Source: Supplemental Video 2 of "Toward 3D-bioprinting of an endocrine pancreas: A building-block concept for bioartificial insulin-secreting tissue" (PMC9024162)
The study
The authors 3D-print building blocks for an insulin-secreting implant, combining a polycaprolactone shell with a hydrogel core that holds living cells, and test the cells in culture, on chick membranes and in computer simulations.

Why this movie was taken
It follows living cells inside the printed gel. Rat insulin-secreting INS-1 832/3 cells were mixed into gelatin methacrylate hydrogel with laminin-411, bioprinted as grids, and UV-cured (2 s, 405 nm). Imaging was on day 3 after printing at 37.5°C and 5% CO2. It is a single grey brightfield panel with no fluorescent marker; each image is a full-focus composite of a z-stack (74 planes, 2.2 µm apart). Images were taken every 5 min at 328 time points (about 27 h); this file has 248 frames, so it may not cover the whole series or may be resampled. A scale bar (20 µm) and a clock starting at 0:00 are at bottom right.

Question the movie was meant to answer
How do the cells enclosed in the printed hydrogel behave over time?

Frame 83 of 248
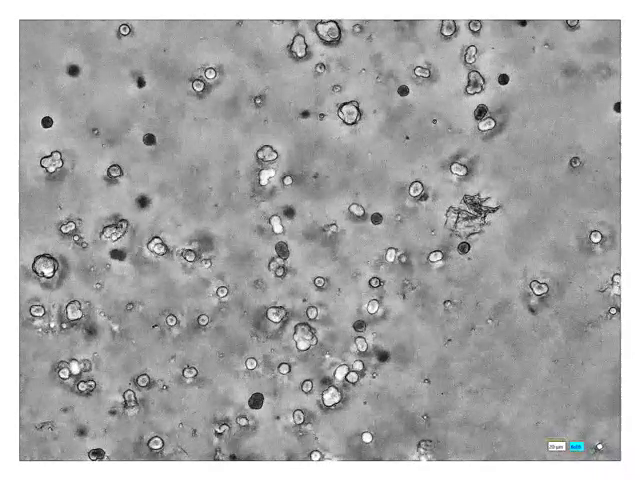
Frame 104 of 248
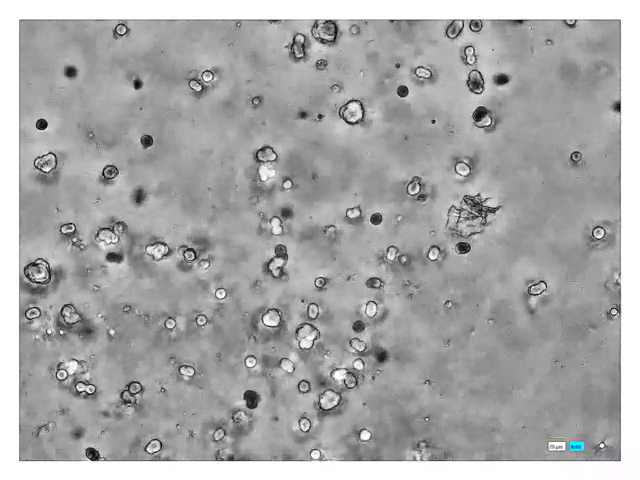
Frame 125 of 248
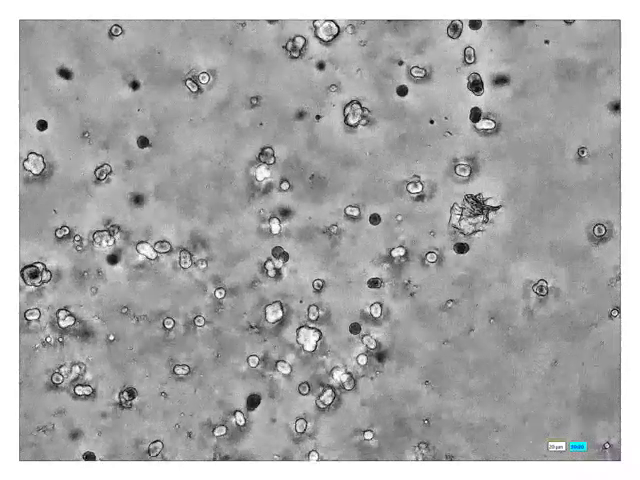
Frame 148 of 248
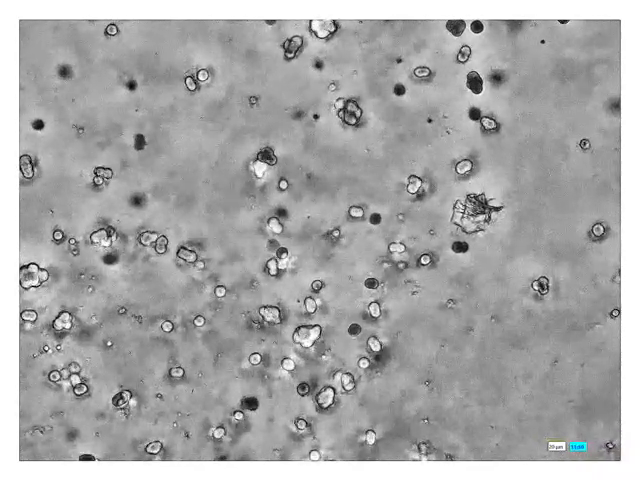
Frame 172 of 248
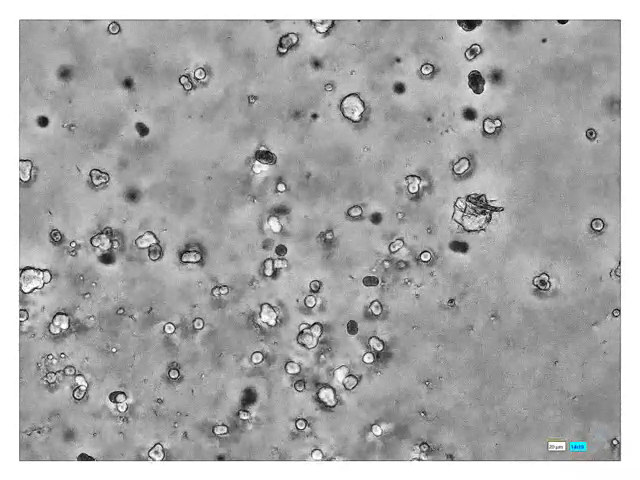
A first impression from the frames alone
The wrinkled patch becomes a faceted, polygonal body, possibly a growing or reorganising crystal rather than a gel fold. Seen: at the start the patch is a fan of dark creases with a faint pale leaf on its lower-left side. From about frame 78 the leaf gains straight borders. By about frames 142-163 the patch is a compact, box-like body with straight internal lines and a straight spike toward the right. From frame 189 its outline is roughly hexagonal with flat facets. A soft gel fold would not be expected to gain flat facets and corners. Inference: a crystal (salt, lipid, amino acid or photoinitiator residue) may be growing or annealing, a crumpled film may be unfolding, or slow vertical gel drift may be revealing other faces of an unchanging faceted object. The notes leave it as a fold or foreign fragment and do not describe this change. A mineral or additive precipitating in the printed gel would matter for stiffness and for nearby cells.

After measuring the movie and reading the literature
Wrinkled patch turns boxy, with no outward growth
One wrinkled fragment in the printed gel comes to look box-shaped over the movie, but its outline gets slightly smaller and most of its tracked creases persist, so it is better read as one existing crumpled piece tilting or refolding than as a growing crystal, although its depth and composition were never measured.

The movie shows insulin-secreting cells in a printed gelatin gel. Right of centre lies one non-cellular object, a crumpled patch roughly 55-65 micrometres across. The first reader saw it change from a fan of creases to a faceted box and suggested a growing crystal. Everything here rests on that one object in one movie; the other three movies cannot show it. The deciding tests, the raw depth stack and polarised light or chemical staining, are not available.

The change of appearance is real. It is not a splice: at the 188->189 stage jump the patch shifts but looks the same. The timing was misread: shape change is fastest before frame 64 and then slows.

Outward growth is not seen where it can be measured. With the neighbouring cell masked, the outline falls 13% from frames 80-88 to 240-248; enlarging the patch artificially by 5% is detected in 4 of 4 frames. Before frame 80 the outline is contaminated. There, tracked corners enclose 7% more area by frame 64 before falling, which is against a simple shrinking. Eighteen of 22 corners survive tracking between frames 16 and 247. The lower border is the exception: it emerges only after about frame 60. Late on the outline is partly rounded, by eye.

The movement fits tilting, without proving it. After removing in-plane stretch, 84-94% of the remaining motion lies along one axis. A two-view test favours three-dimensional motion in 3 of 5 frame pairs (p 0.012-0.032, uncorrected); the two ending at frame 247 give p 0.084 and 0.089. A rigid fit beats shuffled controls only modestly, 0.48 against 0.73 pixels, and the full-span residual points to some true refolding. One adjoining cell passes from bright to dark blur, suggesting local depth change, but cells across the field did not show the same trend, so a shared drift is not shown. Depth drift alone would not move sharp creases sideways, though it may help the border appear.

So: seen are reshaping, continuity of most creases and no late outward growth. Inferred is a pre-existing film or flake that tilts and refolds. Untested are cause, thickness and material.

The paper passages read do not mention the object, and Figure 2d, the only figure of this experiment, shows a crop without it; pictures inside the supplement could not be opened. The nearest paper opened treats sample drift in 3D imaging. A single inclusion that turns and tightens carries little biological weight.

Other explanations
1. Crystal growth or annealing (about 8%). For: straight lines and box late on; lower border appears during the movie; hull +7% to frame 64. Against: outline area falls 13% from frame 80, with a working enlargement control; creases move relative to one another; rounded outline at 248. Growth along depth is untested.
2. Depth drift or focus-composite selection on an unmoving object (about 14%). For: adjoining cell defocuses, lower border sharpens. Against: drift alone should not move sharp creases several px sideways relative to each other, and the 74 x 2.2 um stack (about 163 um) is deeper than the object is wide (Methods). It probably helps the lower border to appear.
3. Film or gel fold refolding without tilt (about 18%). For: gap closure 14->4.6 px, residual above a rigid fit, borderline tests at frame 247. Against: one-axis motion, which a one-way fold could also give.
4. Stage jump or splice: rejected as the cause; creases continue across 40->41 and 188->189.
5. Cells pulling on it: untested; no attached cell seen dragging it.

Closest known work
Nearest opened: PMC10022679, Fast4DReg (passages read). Same: movement of the sample and axial/lateral drift distort 3D time-lapse. Differs: fluorescence correction tool, translations only (it states rotation and shear are not supported); no inclusion turning in a printed gel. Left as new: one case of an inclusion whose apparent shape changes strongly within a bioprint.
PMC3137636 (opened by search terms): tracking unlabelled cells in 3D gels, with gel and off-focus artefacts. Differs: cells, phase contrast.
PMC9548207 (not opened, abstract only): calcium phosphate particles made on purpose in GelMA. Differs: deliberate, no time-lapse of one object.
PMC5799209, PMC10336752 (not opened, abstracts only): creases in compressed soft solids; theory of free surfaces.
Searches were limited; no faceting inclusion in a bioprint was found.

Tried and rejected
First outline segmentation merged with the adjoining cell before about frame 165; redone with the cell masked, still unusable before frame 80. Biological positive control for growth (two enlarging cell clusters) failed: outlines hit the crop edge and no growth was recovered (445-555 and 597-1078 px2, non-monotone); replaced by artificial enlargement, which worked. Corner hull alone cannot see growth at the rim, so it is not relied on alone. Field-wide affine drift fit was noisy (median residual 3.6-6.5 px) and field-wide intensity did not match the adjoining cell. Low rank of tracks is not decisive; replaced by shuffled and epipolar controls. Clock digits too blurred to read. Supplement pictures could not be opened.

